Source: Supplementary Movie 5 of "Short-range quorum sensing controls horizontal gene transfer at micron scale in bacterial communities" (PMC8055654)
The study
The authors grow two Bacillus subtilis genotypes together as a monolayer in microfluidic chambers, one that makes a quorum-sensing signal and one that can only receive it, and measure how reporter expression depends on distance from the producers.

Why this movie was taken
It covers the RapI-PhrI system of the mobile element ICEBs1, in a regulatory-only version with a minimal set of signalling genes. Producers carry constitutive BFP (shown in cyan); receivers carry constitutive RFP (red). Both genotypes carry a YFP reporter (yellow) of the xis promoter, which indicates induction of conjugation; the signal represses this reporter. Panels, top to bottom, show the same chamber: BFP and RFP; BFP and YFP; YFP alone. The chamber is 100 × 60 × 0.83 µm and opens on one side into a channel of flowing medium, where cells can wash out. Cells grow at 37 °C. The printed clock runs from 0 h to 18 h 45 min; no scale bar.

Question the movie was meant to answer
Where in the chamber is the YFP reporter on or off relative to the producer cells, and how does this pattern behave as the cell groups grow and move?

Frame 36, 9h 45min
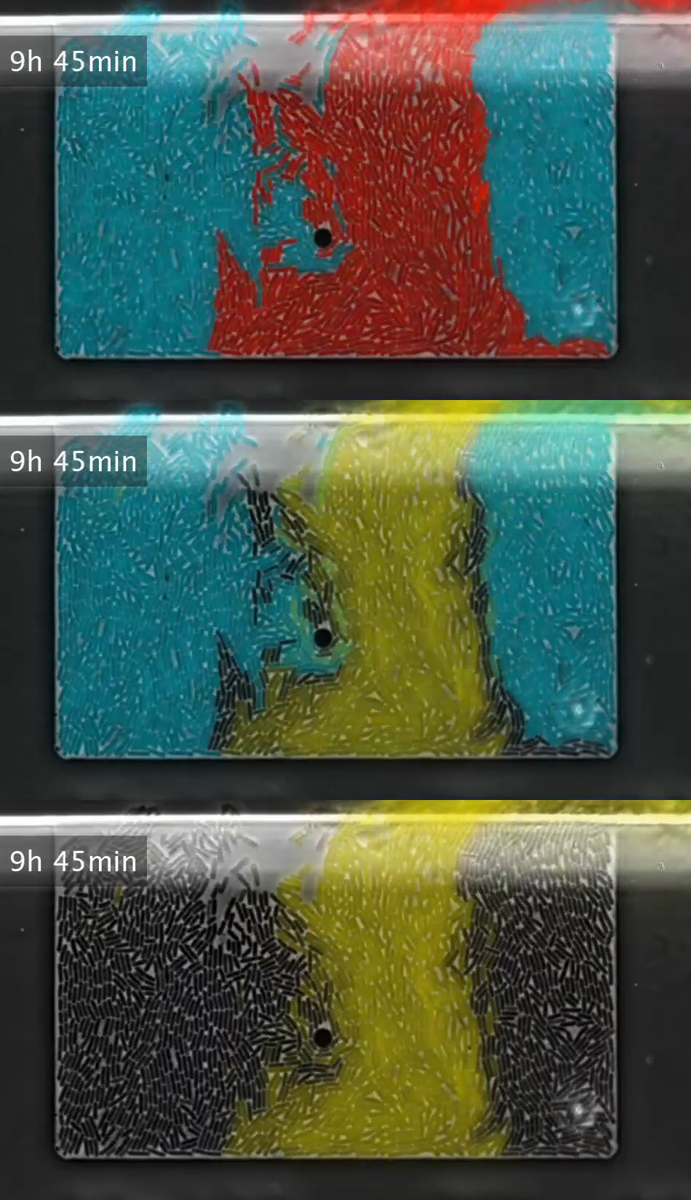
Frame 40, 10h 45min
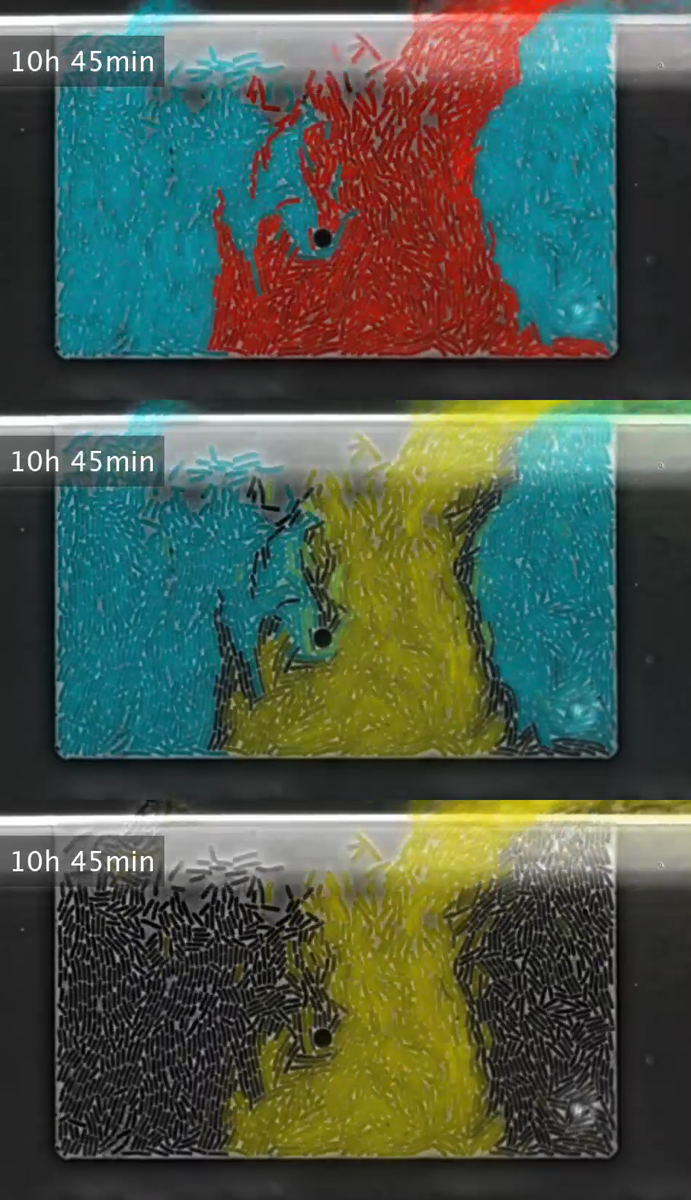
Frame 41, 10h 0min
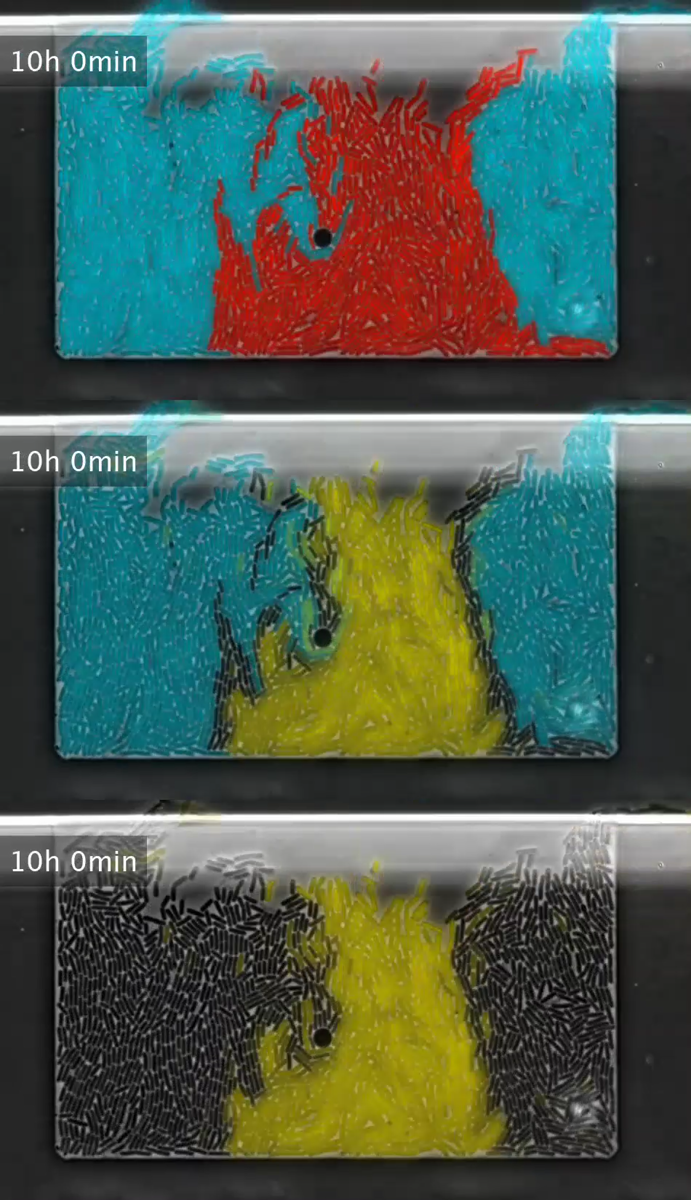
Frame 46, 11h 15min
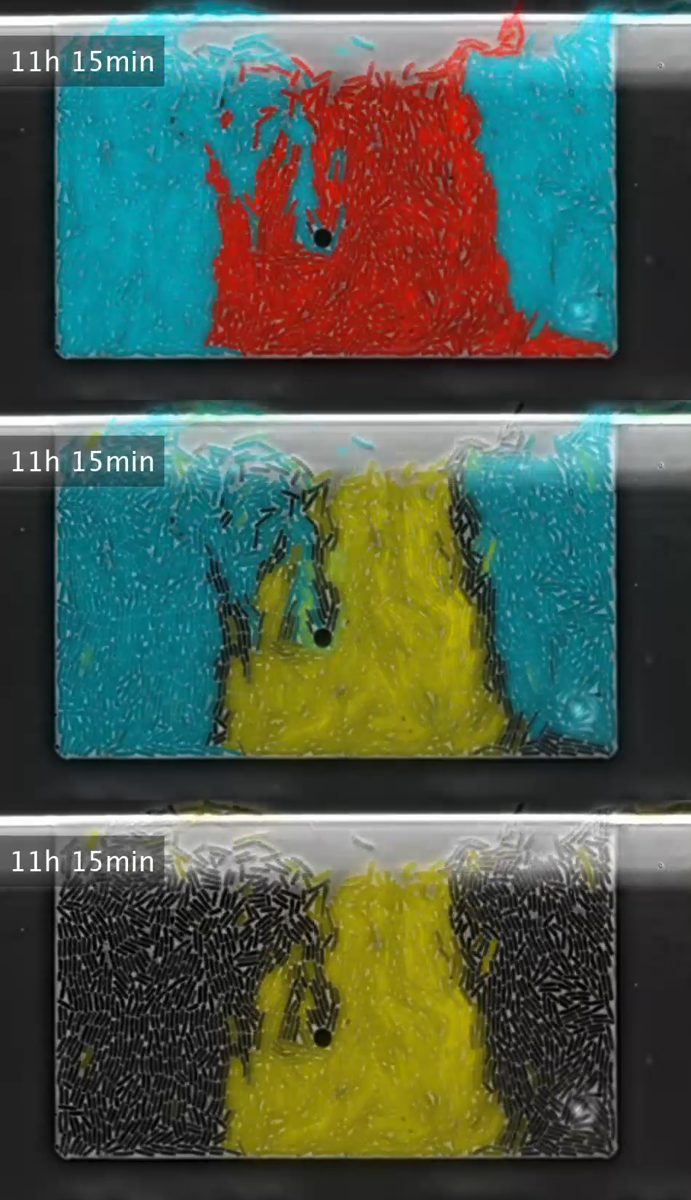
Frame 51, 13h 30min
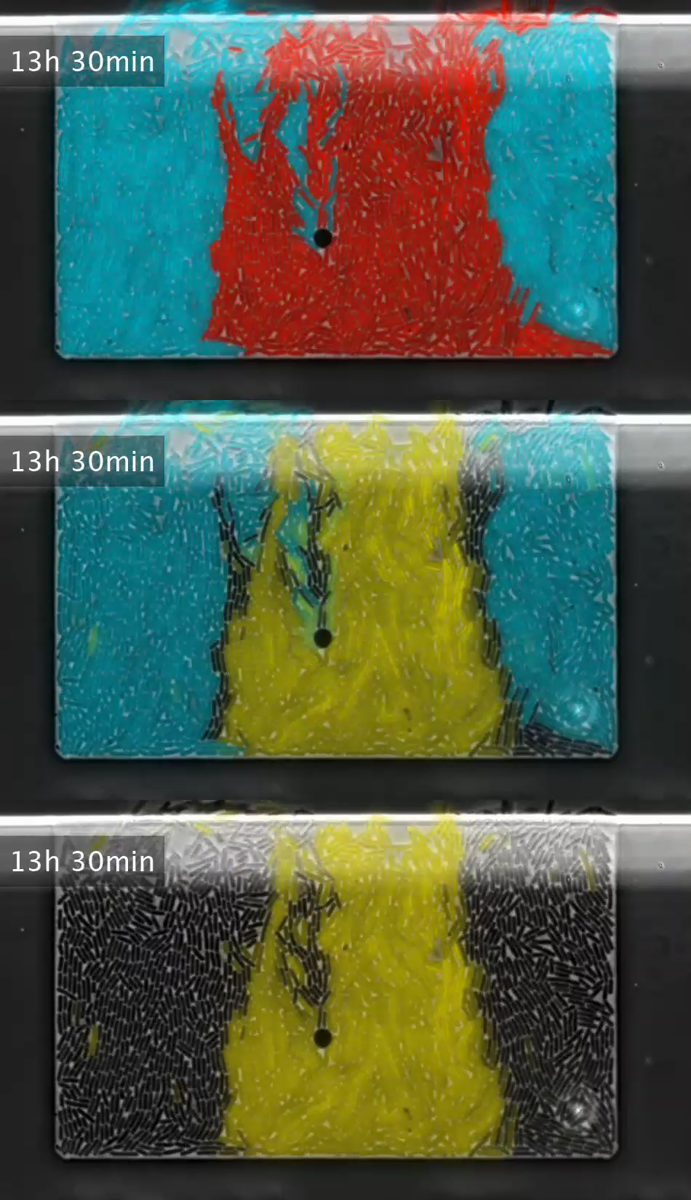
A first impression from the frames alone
Small enclosed producer groups switch on and largely fail to repress neighbours, implying a critical source size. Seen: producers enclosed by receivers brighten to near the receiver-interior level, and many receivers touching them are YFP-on, while receivers beside the large producer groups are mostly dark. Some earlier small groups did repress neighbours. Established: PhrI is taken up by cells. Inference: uptake by many receivers may overwhelm few sources, so cells would read neighbourhood composition rather than contact. Lower PhrI output per producer or transport of YFP-on receivers could look similar.

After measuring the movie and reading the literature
Outnumbered signal-producing bacteria lose their own repression
In one chamber, a pocket of signal-making Bacillus cells that became surrounded by non-makers gradually switched on the gene-transfer reporter that their signal normally keeps off, and so did the non-makers touching it.

What cannot be tested comes first: no PhrI movie blocks import, and the late result rests on one pocket, so cause and lineage stay open.

PhrI is a peptide that ICEBs1 cells release and re-import; it holds the xis promoter off. Large producer blocks here stay dark and darken receivers beside them. Enclosed producer groups behave differently. They are on in 46 of 48 group-frames in frames 54-72, nearly all from one pocket, against 22 of 59 in frames 1-35. The pocket climbs from 0.39 at frame 51 to 0.97 at frame 72 of receiver-interior level, while large-block edges read 0.02-0.05. Receivers touching it read 0.82-0.96, against 0.10-0.23 beside large blocks. Bleed is excluded by dark files resolved between bright cells.

The claim of a critical source size fails. Pocket area does not track YFP (rho -0.04); producer fraction within 6.7 um does (rho -0.52). In Movie 6 most small groups are off (17 of 442 on), while in Movie 7 40 of 66 enclosed group-frames are on. In the phage movie none of the averages rise.

Dilution by uptake does predict much of the pattern. A diffusion-uptake field with a steep response, fitted away from pockets, predicts 0.66 and 0.88 for late producers and neighbours; observed 0.85 and 0.86, where distance alone predicts 0.09 and 0.25. But the fit hardly fixes the decay length, is too bright early and too dim for late producers.

History also counts. At equal producer fraction (0.1-0.3 within 6.7 um), groups are on in 17 of 39 early and 13 of 13 late group-frames, and late pocket cells are far brighter than matched large-border cells (0.90 against 0.43 for receivers). About half the receivers beside the pocket were dark at frame 50 and none by frame 66, though some stayed dark in the mouth zone until nearly frame 72. A slow reporter, a heritable on-state or a lineage making less PhrI would each do this. Extra rapI in one producer strain could add to it.

The paper holds the core: weaker signal in small clusters for PlcR-PapR (Figs 1f, 3d), ICEBs1 donors inducing among recipients (Fig. 4d, Supplementary Fig. 21), and a 6.7 um inhibition zone for this system (Supplementary Fig. 19). I did not find the loss of repression in touching receivers, or its dependence on time. This is a modest, mostly expected extension from one chamber.

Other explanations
1. Slow response or heritable on-state as the main cause (30%; as a contributor 75%). For: equal composition gives different states at different times; receivers on two sides of one producer file differ. Against: dark cells do turn on eventually, and a lag would also do this.
2. The trapped lineage makes less PhrI (10%). For: one pocket, and the late excess brightness fits. Against: earlier groups in this chamber and some groups in Movies 6 and 7 also switch on, but that does not clear the late pocket.
3. Extra rapI in producers (AES6728 has two rapI-phrI copies) (30% contributor). For: producers exceed receivers in frames 46-53 (0.53 against 0.36 at fraction 0.3-0.4). Against: the gap is small by frames 54-72, and bright receivers are not explained. I found no statement of which strain is in Movie 5.
4. Signal washed out at the mouth (10% contributor). For: the pocket drifts toward the mouth. Against: the file at the post is deeper and also on.
5. Bleed, scaling or segmentation (3%): rejected by checks.

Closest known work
Nearest: PMC8055654 (source, opened). Same: uptake-limited signalling, weaker signal in small clusters, ICEBs1 donors inducing among recipients. Left as new: receivers touching an outnumbered ICEBs1 pocket also switch on, and present composition fails to predict the late state.
PMC7449403 (opened): E. faecalis pCF10 conjugation follows recipient-to-donor ratio; well-mixed, not spatial.
PMC9578413, PMC6158512 (abstracts only): ICEBs1 transfer in biofilms; no repression map described.
PMC5482491 (abstract only): model of a threshold colony size; not uptake by non-producers.

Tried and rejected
Critical pocket area: rejected, rho -0.04. Contact or distance alone: fails. Fraction within 4.2 um: fails, but 4.2 um is the conB value, so I repeated it at 6.7 um, where it nearly works early and fails late; at 10-14 um too few late pixels overlap to judge. The 2 um response range used as decay length: predicts 0.12 for late producers against 0.85. Smallness alone: fails in Movie 6, 17 of 442. Bleed or scaling: rejected. Not done: single-cell tracking, raw data in Supplementary Data 1.

